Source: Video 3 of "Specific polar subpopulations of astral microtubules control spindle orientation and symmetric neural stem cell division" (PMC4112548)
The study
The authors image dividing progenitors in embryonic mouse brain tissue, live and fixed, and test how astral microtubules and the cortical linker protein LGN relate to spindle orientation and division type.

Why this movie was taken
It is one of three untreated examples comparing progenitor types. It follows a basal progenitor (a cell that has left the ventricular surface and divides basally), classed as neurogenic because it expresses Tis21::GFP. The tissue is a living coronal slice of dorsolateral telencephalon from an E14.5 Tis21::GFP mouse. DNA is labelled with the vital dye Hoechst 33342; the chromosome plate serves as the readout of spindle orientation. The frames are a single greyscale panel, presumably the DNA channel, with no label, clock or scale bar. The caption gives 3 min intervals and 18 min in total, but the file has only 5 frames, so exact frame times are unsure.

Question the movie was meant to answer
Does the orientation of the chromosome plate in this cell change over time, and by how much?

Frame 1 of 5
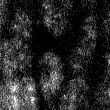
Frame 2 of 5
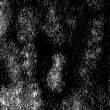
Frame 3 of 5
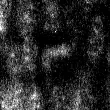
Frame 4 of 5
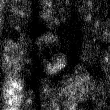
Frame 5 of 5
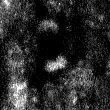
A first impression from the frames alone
A single large plate turn immediately before anaphase, with the axis then held. Frames: the DNA bar lies nearly along the neighbouring nuclei in frame 2 and mostly across them in frame 3, a turn of about 50-60 degrees in the image plane. The flanking nuclei do not turn. Anaphase is under way one frame later, nearly perpendicular to the frame 3 bar, and the separation axis then changes little. Inference: this looks like a late capture of one axis rather than a gradual drift or steady rocking. Orientation would then be set just before anaphase, probably when astral pulling becomes effective at the cortex. Frame spacing is uncertain and any tilt in depth is hidden, so the path and speed are unknown. The frame 2 bar may also have been immature.

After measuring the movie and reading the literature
Chromosome plate swings before division, already published
In one dividing mouse brain progenitor the chromosome plate swings by about 50-65 degrees between two frames just before the chromosomes separate, but the source paper shows this same cell, with angle lines drawn on it, as its example of spindle wobble, and whether a special late locking step exists is untested.

A basal progenitor has left the ventricular surface and divides with little fixed relation to the tissue axis. Does this cell make a deliberate late choice of division axis, or does its spindle simply wobble? The cause cannot be tested here: poles, microtubules and cortex are not imaged. A proper timing test needs raw tracks, which are not published.

The turn itself is real, in one cell. The chromosome plate lies at 79° from horizontal in frame 2 and 28° in frame 3, or 13.5° without a dim hook, a turn of 51-66° in the image plane. Neighbouring nuclei do not rotate (0°, r = 0.88), and the measurement recovers known rotations exactly. The chromosomes then separate along 106° and 101°, as the frame 3 plate predicts and the frame 2 plate does not. Depth tilt may still alter the exact size.

The reading of a single late capture is not supported. Frame 1 is a broad mass without a reliable angle, so only one clear plate precedes the turn, and 'single' cannot be judged. The published figure dates the turn between -6 and -3 minutes.

Among the paper's 20 basal progenitor tracks, read by eye, about 3 turn by 35° or more in the last six minutes and about 5 in the four minutes before that. All 3 late turners had first swung the opposite way. Of five other movies, all apical cells, one has a similar late turn of about 78° (Video 13, nocodazole), while four show smaller drift or swings.

Some evidence goes against wobble alone. Most plotted tracks flatten around anaphase. Two LGN-overexpressing basal progenitors also change angle in the last 2.5-5 minutes. No plotted track matches this cell well, so the smoothed plot may hide fast turns.

The most economical account remains the authors' own: large, apparently random metaphase wobble, averaging 38° in these cells and continuing until anaphase. That this cell is one example of it is inference. The paper's association of fewer astral microtubules with more variability suggests weak anchoring, also inference for this cell.

The source paper already shows this cell and draws these angles. Links between a settled axis and anaphase onset are described in frog epithelium, and wide metaphase variation in fly wing discs. Nothing observed here is new. What stays open is whether a few basal progenitors set their axis in a distinct last step, which would need pole tracking in 3D at shorter intervals.

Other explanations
1. Late capture of one cortical axis by astral pulling (about 10%). For: one visible turn, then an axis held to about 5° over two frames; late angle changes also in 2 of 2 cells of Fig. 8-figure supplement 1 and a late turn in Video 13. Against: about 3 late against 5 early turners of 20 in Fig. 1F, the 3 late ones being swings back. The paper links fewer apical/basal astral microtubules and less LGN with more variability, the reverse of strong pulling. No pole or cortex marker here.
2. Maturation of a prometaphase mass into a plate (about 7%). For: frame 1 is ring-like and frame 3 keeps a hook. Against: frame 2 is as elongated as frame 3 (2.2 against 2.1), and the authors label -6 min metaphase.
3. Tilt in depth or a change of optical section (about 8% as the main cause; it may alter the exact angle in any case). For: 2.5 µm steps, 3-6 sections, and the hook. Against: the field matches at r = 0.88 and the anaphase axis agrees with the turned plate.
4. Field rotation, drift or a splice: excluded for frames 2-3 by registration. Frames 3-4 do shift by about 10 px with 5° rotation (r = 0.73), so angles across that step carry a further error of about 5°.

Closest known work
Nearest: PMC4112548 (source, opened). Same cell, same turn, same angle lines, read as random variability. Left over as new: nothing observed, only the untested question of whether turns have a preferred time.
PMC5839792 (opened): Xenopus epithelium, citing Larson and Bement 2017. Spindles rotate slowly to the cell's long axis, then oscillate; anaphase onset correlates with pole contacts on the final axis. Same idea, different tissue, poles tracked.
PMC4958339 (opened): Drosophila wing disc. Metaphase angles vary widely and do not reliably predict division orientation until anaphase, though orientation settles about halfway from nuclear breakdown to anaphase.
PMC12179144 (opened): organoid radial glia. Hedgehog activation gives fewer astral microtubules and more spindle rotation; apical cells.
PMC6959978 (not opened, abstract): mouse epidermis, axis corrected in telophase, a different stage.
PMC151436, Haydar 2003 on spindle rotation in telencephalon: tried, not in the open collection, so it could not be used.

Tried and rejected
- Splice, drift or field rotation between frames 2 and 3: rejected by registration.
- Noise as the source of the turn: rejected by resampling and the rotation control.
- Late turn as a general feature: not seen in 4 of 5 other movies. Metaphase plates: Video 1, 88, 87, 98, 102°; Video 2, 96, 104, 113° with the lower daughter at 129°; Video 6, 97, 86, 95, 104°; Video 7, 102, 72, 86° then daughters at 79-81°, a swing and part return.
- Video 13 goes the other way: 90° to 12°, then daughters at 30-40°.
- Using Fig. 8-figure supplement 1 as evidence against capture: withdrawn on rechecking. The caption calls white lines intermediate, but by eye the time 0 line of panel B does not clearly lie between the two earlier ones, and both cells move late.
- Matching this cell to one Fig. 1F track: failed. The nearest passes about 0° at -6 min and about 33° at -3 min, less than the 62-76° from vertical measured here, so the smoothed tracks may understate fast turns.
- Fig. 1F could not be digitised by colour, as figure files were not in the sandbox; counts are by eye.
- Folders for Videos 10 and 11 were present but not opened by me, so not used.

